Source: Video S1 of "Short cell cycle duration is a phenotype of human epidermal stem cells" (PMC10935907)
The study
The authors isolate keratinocytes from surgical discards of normal adult human skin, plate them without sorting or passaging (passage 0), and follow individual cells and their descendants by time-lapse imaging to build lineage trees and measure the time between successive divisions.

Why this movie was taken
It is one of two example time-lapse recordings of these cultures. The cells are untreated and the grey images are label-free, with no fluorescent marker. It is a single panel: one fixed field of a 96-well plate, imaged with a 10X objective in an Incucyte S3. The field is 1.61 x 1.21 mm (1.95 mm²); scale bar 400 µm. Images were recorded every 20 min according to the paper; the file may show fewer distinct time points. The printed clock runs from 0 d to 14 d. Only about 5% of plated cells attach; medium was replaced after 24 h, when further cells were lost, then every 2-3 days. Which donor is shown is not stated.

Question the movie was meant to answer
Do individual plated keratinocytes divide and form colonies, and how do any such cells and their descendants behave over the recording?

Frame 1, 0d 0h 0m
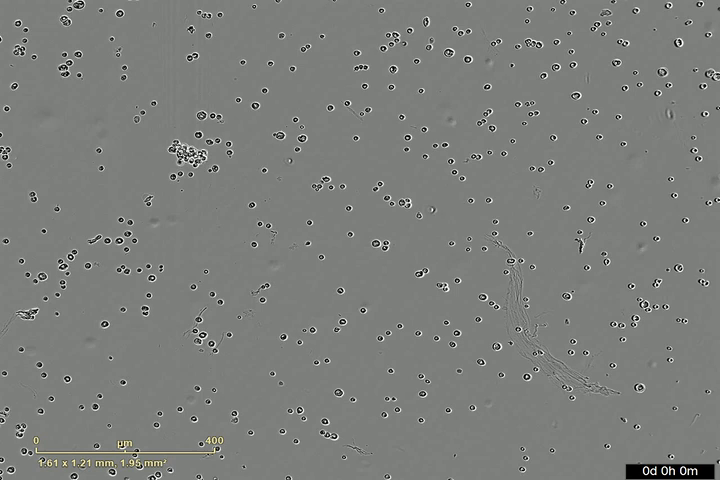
These keratinocytes have just been separated from adult skin, and nearly all are still suspended or merely settled. In the epidermis, keratinocytes sit in a stratified sheet: basal cells grip the basement membrane through integrins and include the stem and progenitor cells, while daughters that commit to differentiation detach, move upward, enlarge and cornify. Enzymes break the desmosomes and integrin contacts, so cells from several layers, at different stages of commitment, have been plated together, unsorted. In culture, a cell able to found a colony must rebind substrate through integrins, spread, re-enter the cycle and divide repeatedly; committed cells usually fail to attach or stop after few divisions. The experiment asks which individual cells do this, and how their descendants' division times compare.

At time zero, several hundred cells are round and refractile, with no lamellipodia, spreading or colonies, as expected before adhesion. Their diameters vary: the many small ones are probably basal-like and the larger ones perhaps more differentiated, though size alone cannot prove it, and a few non-keratinocytes may be present. Most are single, but one tight cluster of a few dozen looks incompletely dissociated, so it is not a clone. The long fibrous strand is probably residual dermal matrix or other tissue debris. Nothing yet distinguishes future founders from cells that will be lost.

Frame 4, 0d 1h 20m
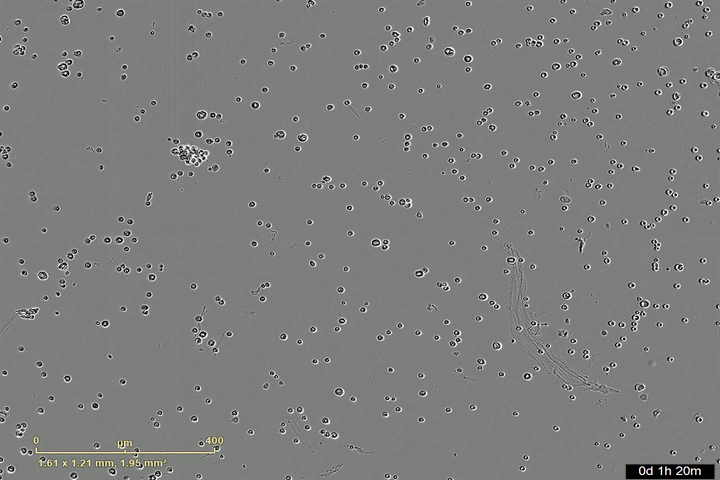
The keratinocytes are still arriving at the bottom of the well, and none has visibly begun to spread. In the half of the field around the fibrous strand, round cells have appeared on previously empty substrate, some at 40 min and many more by 1 h 20 min, while the out-of-focus shapes seen there at the start have gone. Sedimentation from suspension explains this better than division: 80 min is far too short for cycling to add so many cells, and most appear away from any possible parent. The new pairs and short chains are therefore probably chance neighbours, not sisters, which matters for later lineage tracing.

Most cells already down have kept their places, though a few have shifted or gone. Integrins may be making first contacts with the substrate, but a cell merely resting in still medium would look the same. All remain round and refractile, without lamellipodia, and the tight cluster is still undispersed, so founders cannot yet be recognised.

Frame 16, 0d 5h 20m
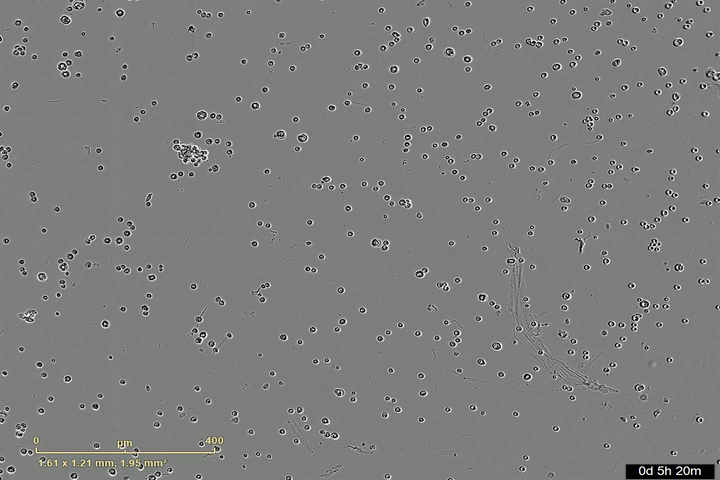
The keratinocytes have largely finished settling, and over these four hours most hold their positions without visibly spreading. There is no second wave of arrivals like the one in the first 80 min. What is still coming down is mainly fine fibres, probably residual matrix.

Some cells are clearly not anchored. Beyond the fibrous strand, a loose chain had gathered into a compact clump by 2 h 40 min. Elsewhere, a small cell shifted around its larger neighbour and then disappeared, and between 2 h 40 min and 4 h another round cell apparently moved to touch a neighbour. With no lamellipodia visible, drift in the medium followed by cell–cell sticking explains this better than crawling, though tugging by fibres is possible. These groups are therefore aggregates, not clones.

The stationary cells may be forming integrin contacts, but staying put does not prove adhesion. In culture, keratinocytes freshly isolated with enzymes often need many hours to spread, so the delay does not yet mark cells as non-viable or committed. No division is evident.

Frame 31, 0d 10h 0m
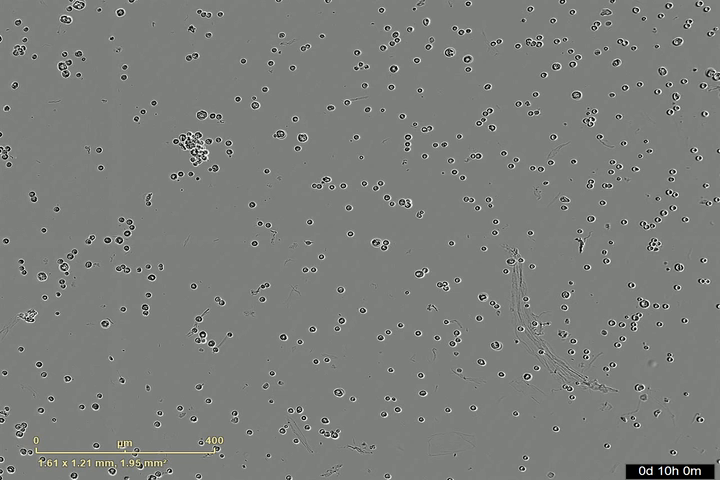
Most keratinocytes remain round and in place through these 4 h 40 min, with no visible spreading, so their commitment to adhesion is still unresolved.

The tight cluster is the exception. It holds its shape until about 8 h, then by 9 h 20 min has shifted into a more upright, two-lobed mass that meets a round cell just outside it, while most nearby single cells stay put. Its cells move together without dispersing, so they are probably still joined by surviving desmosomes or cadherin junctions, or stuck together by matrix or released DNA. The change is late and fairly sudden, which suggests a three-dimensional clump, weakly held to the plastic, tipping or settling. Active pulling by cells beginning to grip the substrate could also do this, but no protrusions are visible to support it.

This is rearrangement of an existing aggregate, not clonal growth: no division is identifiable, and founders still cannot be recognised.

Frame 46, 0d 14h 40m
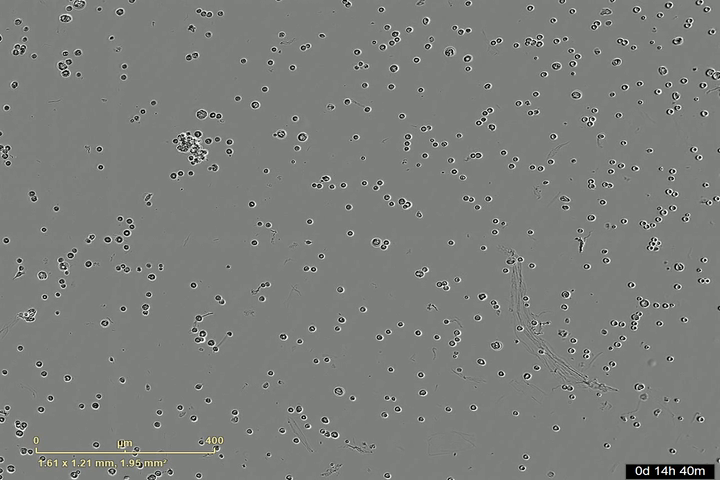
Attachment is beginning in at least one cell, while most of the keratinocytes remain round. In the small group far from the tight cluster, on the opposite side of the field from the fibrous strand, one cell becomes pointed and elongated between 10h 40m and 12h and keeps that shape. It has probably engaged integrins and polymerised actin to push out a process. It may be an early-spreading keratinocyte, but a fibroblast, melanocyte or immune cell could look the same, so it is not yet a founder.

A scattered minority of small round cells is also mobile, some near the tight cluster and more in the half of the field with the strand. They travel at roughly 20–35 µm per hour, all within a narrow range of headings, while their neighbours stay still. Independently crawling cells would spread over many directions, so slow drift of unattached cells along the well bottom is the better explanation, and the still neighbours are simply held more firmly. No protrusions or divisions are evident, and the tight cluster persists.

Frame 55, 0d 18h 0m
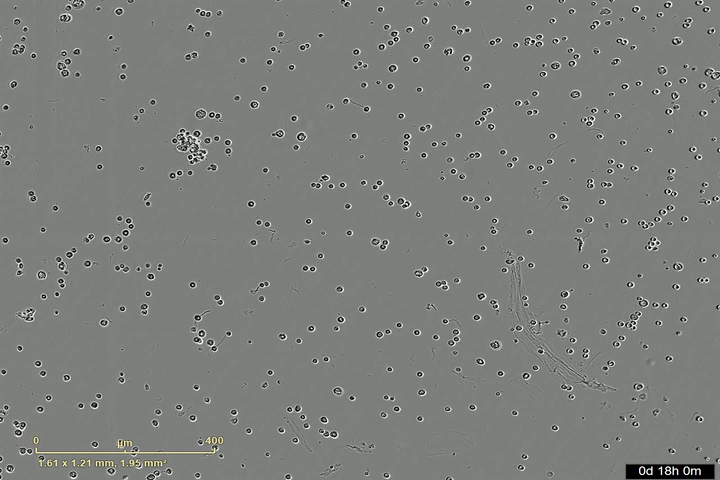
Most keratinocytes stay round, refractile and in place through these 3 h 20 min, with no convincing increase in spreading and no identifiable division. At 18 h, attachment is still the limiting step.

The pointed cell in the group opposite the fibrous strand keeps its shape until at least about 16 h 40 min but looks shorter by 18 h. If that is real, its process was probably a tentative integrin–actin contact that it has partly withdrawn, rather than the start of stable spreading.

Near the strand's lower end, a neighbouring pair closes about 20 µm on an adjacent column of cells between roughly 16 h and 17 h 20 min and then sits against it. Weak attachment, with drift or an unseen fibre drawing the cells together, is probably the cause; crawling is possible, but no protrusions show. A loose matrix fibre farther up also swings to a new angle around 15 h, so some material is still free to move. The enlarged group is another aggregate, not a clone. The tight cluster is still intact.

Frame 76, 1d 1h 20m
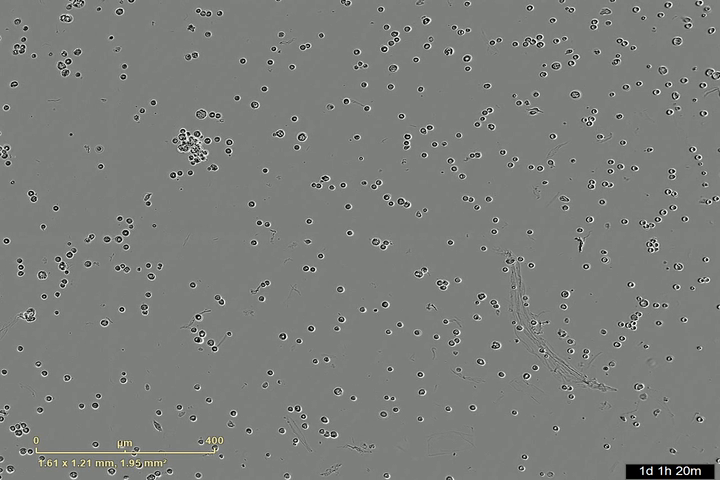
Attachment is spreading beyond the first tentative case, though only to a few cells. By 1d 1h 20m, one cell among the group above the fibrous strand and another near the scale bar are spindle-shaped where round cells sat at 18 h. They have probably formed integrin contacts and polymerised actin, but their identity is unproven: pointed shapes also suit fibroblasts or melanocytes. Most cells remain round and in place, and no division is identifiable.

Several small round cells between the tight cluster and the field edge change position while larger neighbours stay still. The two easiest to follow advance gradually by roughly 100–250 µm, in a broadly shared direction. That favours slow drift of unattached cells, though crawling lymphocytes remain possible.

A fibre-bearing clump far from the strand compacts by about 21 h 20 min, probably through aggregation or shrinkage of its matrix rather than growth. No wholesale loss is visible after 24 h, so either the medium change has not happened yet or it removed few cells here.

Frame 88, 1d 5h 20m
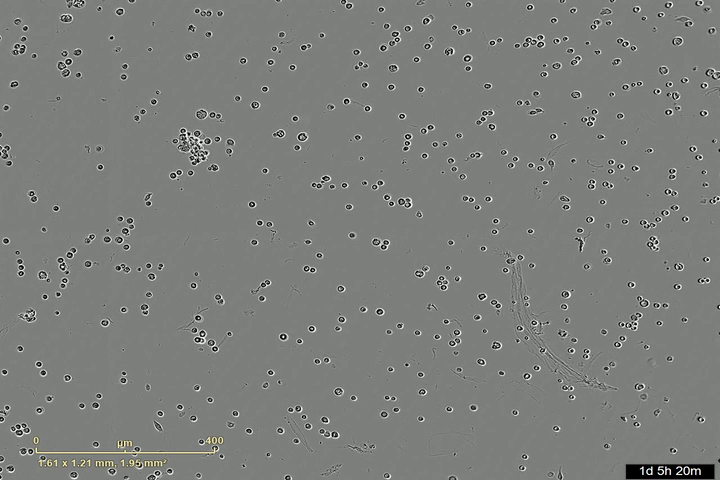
Firm attachment is still rare, but the few cells that have begun it are keeping their shape. The spindle cells above the fibrous strand and near the scale bar remain elongated through these four hours. By 1d 5h 20m two more elongated cells are visible at the margins of the field, one beyond the strand and one below it, though they may have moved into view. Persistent elongation suggests maintained integrin–actin contacts, but keratinocyte identity remains unproven. Most cells stay round and in place.

Small round cells keep travelling, not only near the tight cluster but across the field, at about 15–40 µm per hour, while larger neighbours stay put. Their headings remain close together and match those of earlier movers, whatever their position. A common direction kept for a day is what slow drift of unattached cells would give; crawling immune cells would be expected to scatter. Cells that veer or stop have probably met an obstacle or a sticky neighbour.

No division is identifiable, and no wholesale cell loss has occurred.

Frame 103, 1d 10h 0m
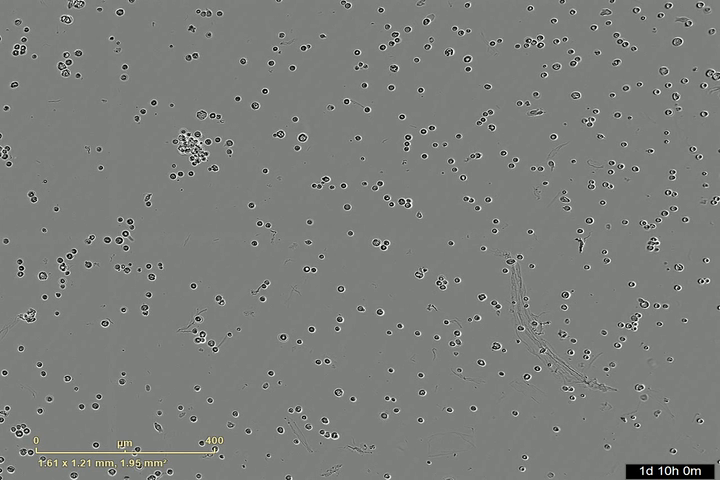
Most keratinocytes have still not spread. They stay round and in place through these 4 h 40 min, with no identifiable division, so attachment remains the bottleneck at 34 h.

The few elongated cells are not equally stable. The one in the group above the fibrous strand stays elongated, whereas the one near the scale bar looks shorter and more irregular by 1d 10h, perhaps because it is partly withdrawing its process or turning. The elongated cell at the lower margin is no longer recognisable and may have rounded up or left the field.

Around the tight cluster, small round cells keep travelling. One crosses open substrate for about 180 µm over four hours; another passes beside the cluster, covers about 160 µm, and slows near the row of cells beneath it. Their heading is the one shared by movers elsewhere in the field, and has hardly changed since the first day, so slow drift of unattached cells remains the best explanation. The tight cluster itself is unchanged.

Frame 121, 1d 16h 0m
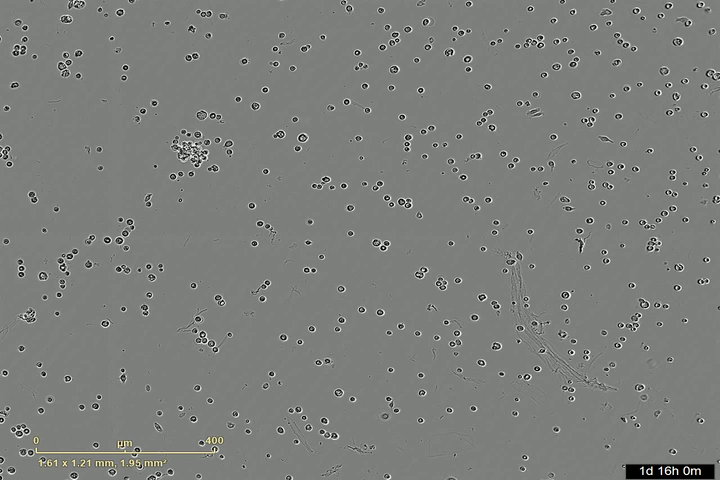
A few cells now appear to be gripping and pulling on the substrate, but most remain round and in place at 40 h. The elongated cell near the scale bar, which looked shortened at 1d 10h, is a clear spindle again, so its adhesion was being remodelled rather than lost. Above the fibrous strand, a second spindle has formed where a compact, slightly pointed cell sat at 1d 10h. That cell puts out a short process by 1d 10h 40m and is drawn out at both ends by 1d 12h 40m, without leaving its place. It has therefore spread where it settled, probably by integrin–actin traction, though its identity is unknown.

The tight cluster changes from an upright to a broader mass between about 1d 10h 40m and 1d 12h, then largely holds that form. Another slump of a weakly held clump is likely; early spreading of its edge cells is possible.

Small round cells still travel, at about 25–35 µm per hour and on closely similar headings across the field, so drift of unattached cells remains the simplest explanation. No division is identifiable.

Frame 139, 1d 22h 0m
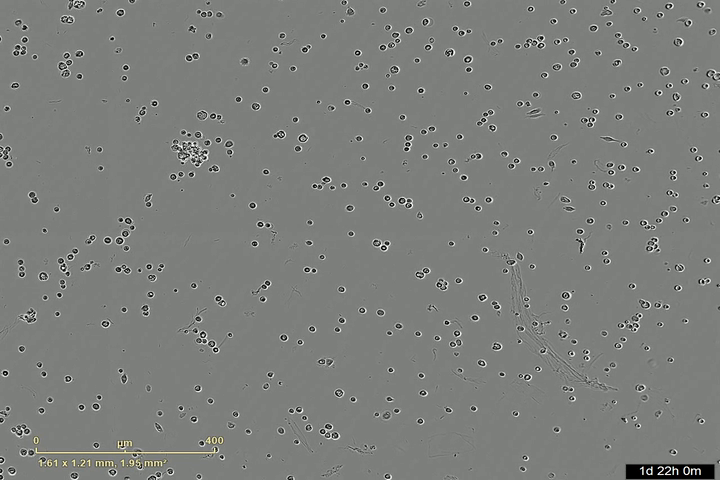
Attachment is advancing cell by cell, still in a small minority. The spindle above the fibrous strand is longer and thinner by 1d 22h and holds nearly the same place, so integrin–actin contacts are probably extending its ends. In a touching pair between the scale bar and the strand, the previously round outline is now flatter and pointed. This is the nearest thing to early keratinocyte spreading so far, although identity is unproven and nothing shows the two are sisters.

Another cell, up and across from the tight cluster, loses its sharp refractile rim by about 1d 18h 40m and stays granular. Membrane failure and death could explain this, as could early flattening.

Below the cluster, two small round cells each travel about 130–140 µm toward the scale bar. Their heading is close to that of movers elsewhere in the field, which fits drift of unattached cells. The cluster and most single cells are unchanged, and no division is identifiable.

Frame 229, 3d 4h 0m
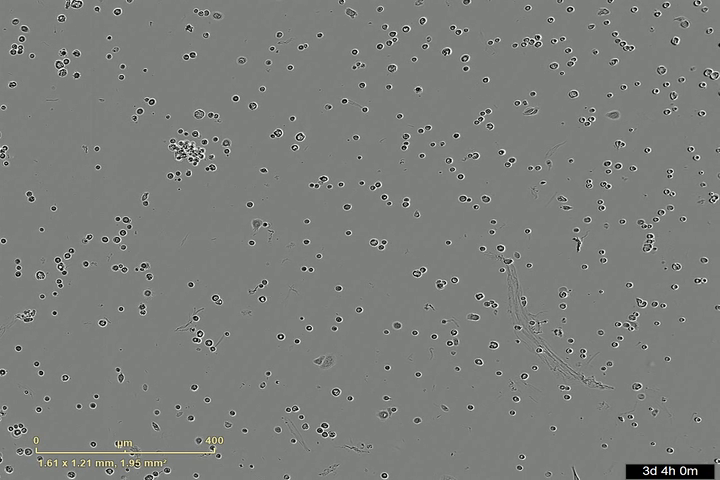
Several cells are now going from resting on the plastic to spreading on it, so attachment has taken a clearer step, although only in a small minority. In the touching pair between the scale bar and the strand, the two cells behave differently: one flattens into a broad, low-contrast patch, while its partner stays compact, dark and pointed. A round cell above the strand keeps its place, loses its refractile rim around 2d 18h–22h, then widens by 3d 4h. Integrin engagement and actin-driven lamellipodia probably underlie both, and the broad shape suits keratinocytes better than the earlier spindles did, though swelling during death can look similar early on.

The spindle above the strand shows that attachment can include crawling. It reaches a round neighbour by about 2d 4h, then contracts against it. It does not stay inert: it stretches out again at 2d 8h and pushes out processes around 2d 12h, before long compact periods. Repeated extension and retraction argue for a live, weakly anchored cell rather than a dying or dividing one. Most cells and the tight cluster are unchanged.

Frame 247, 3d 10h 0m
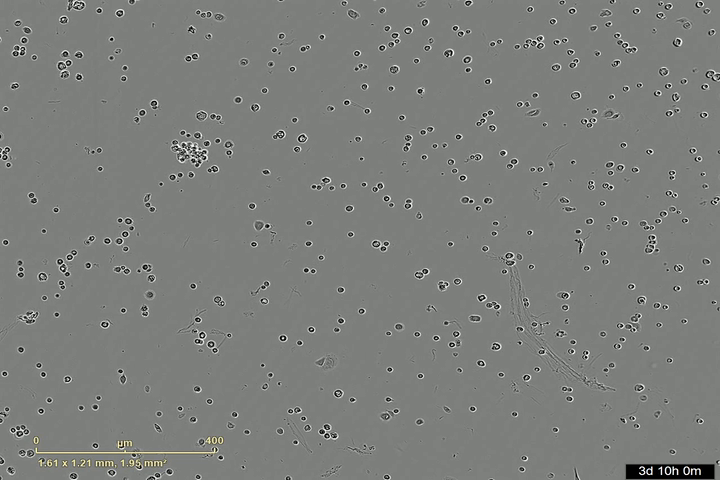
The spindle cell above the fibrous strand is now clearly crawling under its own power. For over a day it had stayed against a small round neighbour. At 3d 4h 40m it reaches away from the flattened cell above it, by 3d 6h it has stretched into a slender spindle aimed at that cell, and by 3d 6h 40m it has shortened and moved up beside it, roughly 60 µm away, leaving the round neighbour behind. Drift does not change a cell's shape this way. Actin-driven protrusion, new integrin contacts and myosin contraction at the rear probably do, and the reversal suggests it was exploring before it committed.

The two stay together through 3d 10h, perhaps through cadherin contacts, though their identities are unproven. The extra cell arrived by migration, not division, so this is not a clone.

At the strand's top, a round cell floats in at 3d 4h and lodges against its neighbours by 3d 4h 40m without spreading, so it is a late arrival. The broad cell between scale bar and strand persists with its compact partner, supporting stable adhesion. Most cells stay round, and no division is identifiable.

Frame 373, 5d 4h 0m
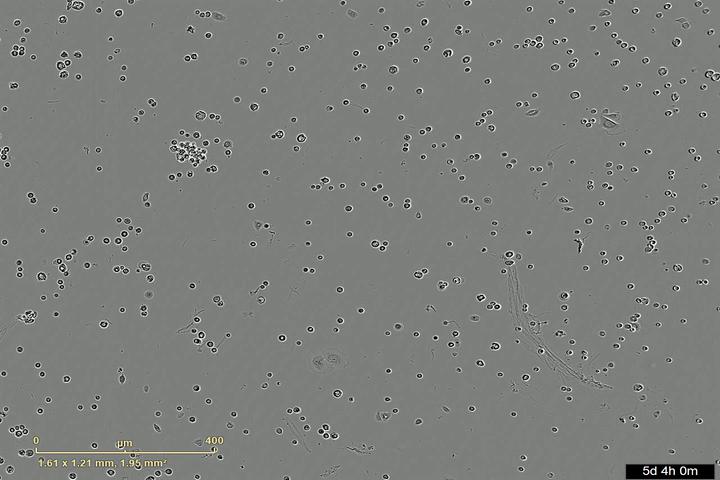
The first division has occurred, and it starts from a single founder. In the pair between the scale bar and the strand, the pointed partner shrinks from about 3d 12h to a small dark remnant, probably dying, while the broad cell keeps spreading. At 3d 23h 20m the broad cell rounds up with a bar across its middle, probably the metaphase plate, and at 4d 0h two mirror-image cells lie side by side. The two broad cells seen at 5d 4h, together about 85 µm wide, are therefore sisters. The remnant ends up against or inside one of them, perhaps engulfed.

Another keratinocyte-like cell, the broad one above the strand, enters mitosis without completing it. It rounds by 4d 20h, pinches into two lobes at 4d 20h 40m, and is one spread cell again by 4d 21h 20m, apparently with two nuclei. Its cleavage furrow probably regressed. Human epidermal keratinocytes can become binucleate as they differentiate (PMC3004957), though culture stress could do the same. By 5d 4h this cell has crawled across to the smaller crawler, and a bright edge marks where they meet. Most other cells stay round.

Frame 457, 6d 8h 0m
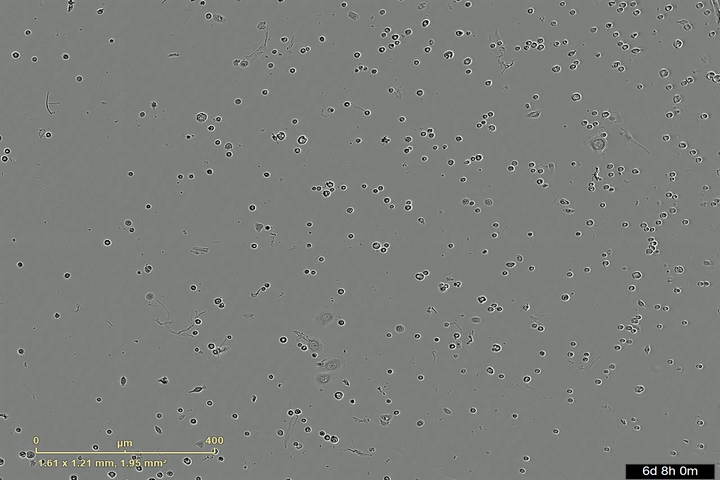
Both daughters of the founder now divide, about 37 and 39 h after their own birth. One rounds up at 5d 12h and is two cells by 5d 12h 40m; her sister rounds at 5d 14h 40m and is two by 5d 15h 20m. Each mitotic rounding is over within about 80 min. The quartet is thus a single four-cell clone. Its members stay near one another while changing places, probably through weak cadherin contacts, and span about 135 µm at 6d 8h.

Between 6d 3h 20m and 6d 4h the tight cluster, the fibrous strand and most round cells around the cluster vanish in one step. A medium change, rather than death, best explains this, and it shows how weakly they were held. The quartet withstands it through integrin adhesion, and round cells in the middle of the field also stay.

Beside the broad, probably binucleate cell above the strand's site, a cell that had been round and still for days becomes pointed from 6d 1h 20m, before the medium change, and is a spindle by 5h 20m. Staying round for days therefore does not prove a cell is dead.

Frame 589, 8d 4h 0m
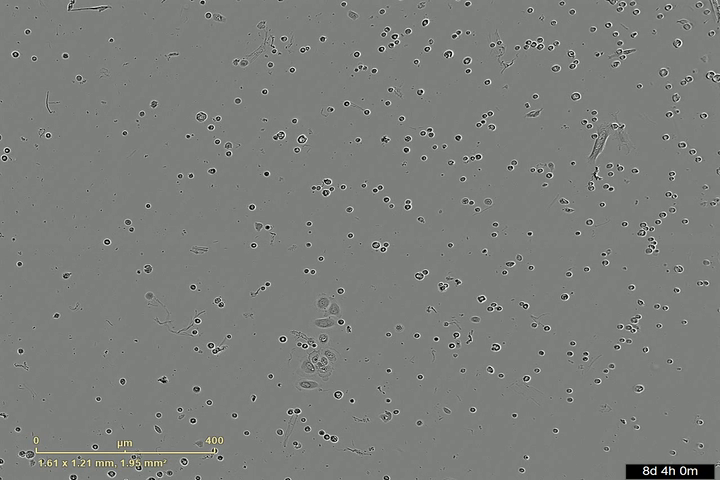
The clone is in its fastest growth. The four keratinocytes become six by 6d 14h and eleven by 8d 4h, through seven divisions whose daughters first appear at 6d 12h, 6d 14h, 7d 0h, 7d 6h 40m, 7d 8h 40m, 7d 14h and 8d 1h 20m. Most show brief mitotic rounding, so growth is by division in place, not immigration.

The relatives cycle at very different rates. Two sisters born at 6d 12h divide after about 19 and 21 h, whereas the cell carrying the bright inclusion takes about 47 h, and two sisters born at 6d 14h have not divided 38 h later. Sisters tend to resemble each other more than cousins, as if cycle length or commitment is partly inherited. The upper trio descends from one quartet member that moved away from the others and divided, so the colony's two parts do not mean two founders.

Above the strand's site, the broad, probably binucleate cell itself lengthens from about 7d 9h into a stout cell roughly 90 µm long. At the field margin, a round cell sprouts several branches from 6d 20h and becomes bipolar, which suits a melanocyte or fibroblast.

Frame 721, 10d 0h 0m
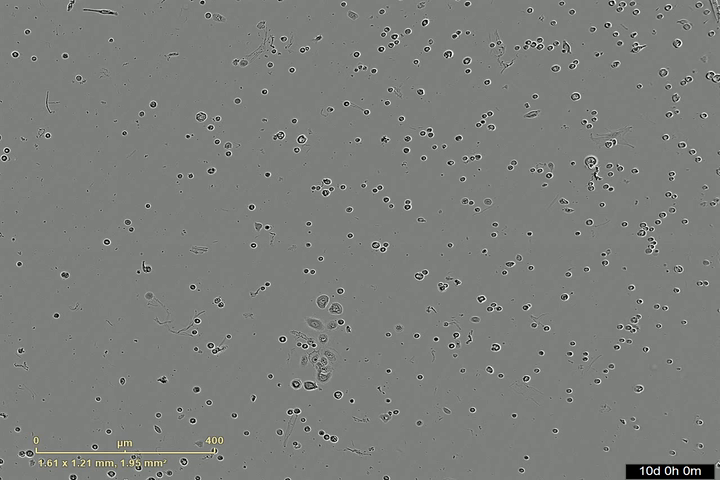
The keratinocyte clone completes its last divisions and then stops. One upper cell divides by 8d 4h 40m, about 29 h after its birth; the long cell at the lower end by 8d 17h 20m and its granular sister by 8d 18h 40m, each after 27–29 h. That makes about 14 cells, after which none divides through 10d. Thirteen divisions from one founder account for them: most lines have completed four rounds, while the pair of sisters born at 6d 14h stopped after three.

The youngest sisters at the lower end change first. One rounds up from about 9d 15h and stays refractile for over 8 h, and the other retracts by 10d. Mitotic rounding in this clone lasts no more than about 80 min, so loosened integrin adhesion is likelier, through differentiation, stress or early death. Upper cells also thicken and crumple.

Above the strand's site, the stout cell contracts by 8d 12h and stays compact through 10d, so detachment or death is likely. Its thin neighbour keeps remodelling long processes and apparently carries small round cells with it, a shape suggesting a fibroblast, though unproven.

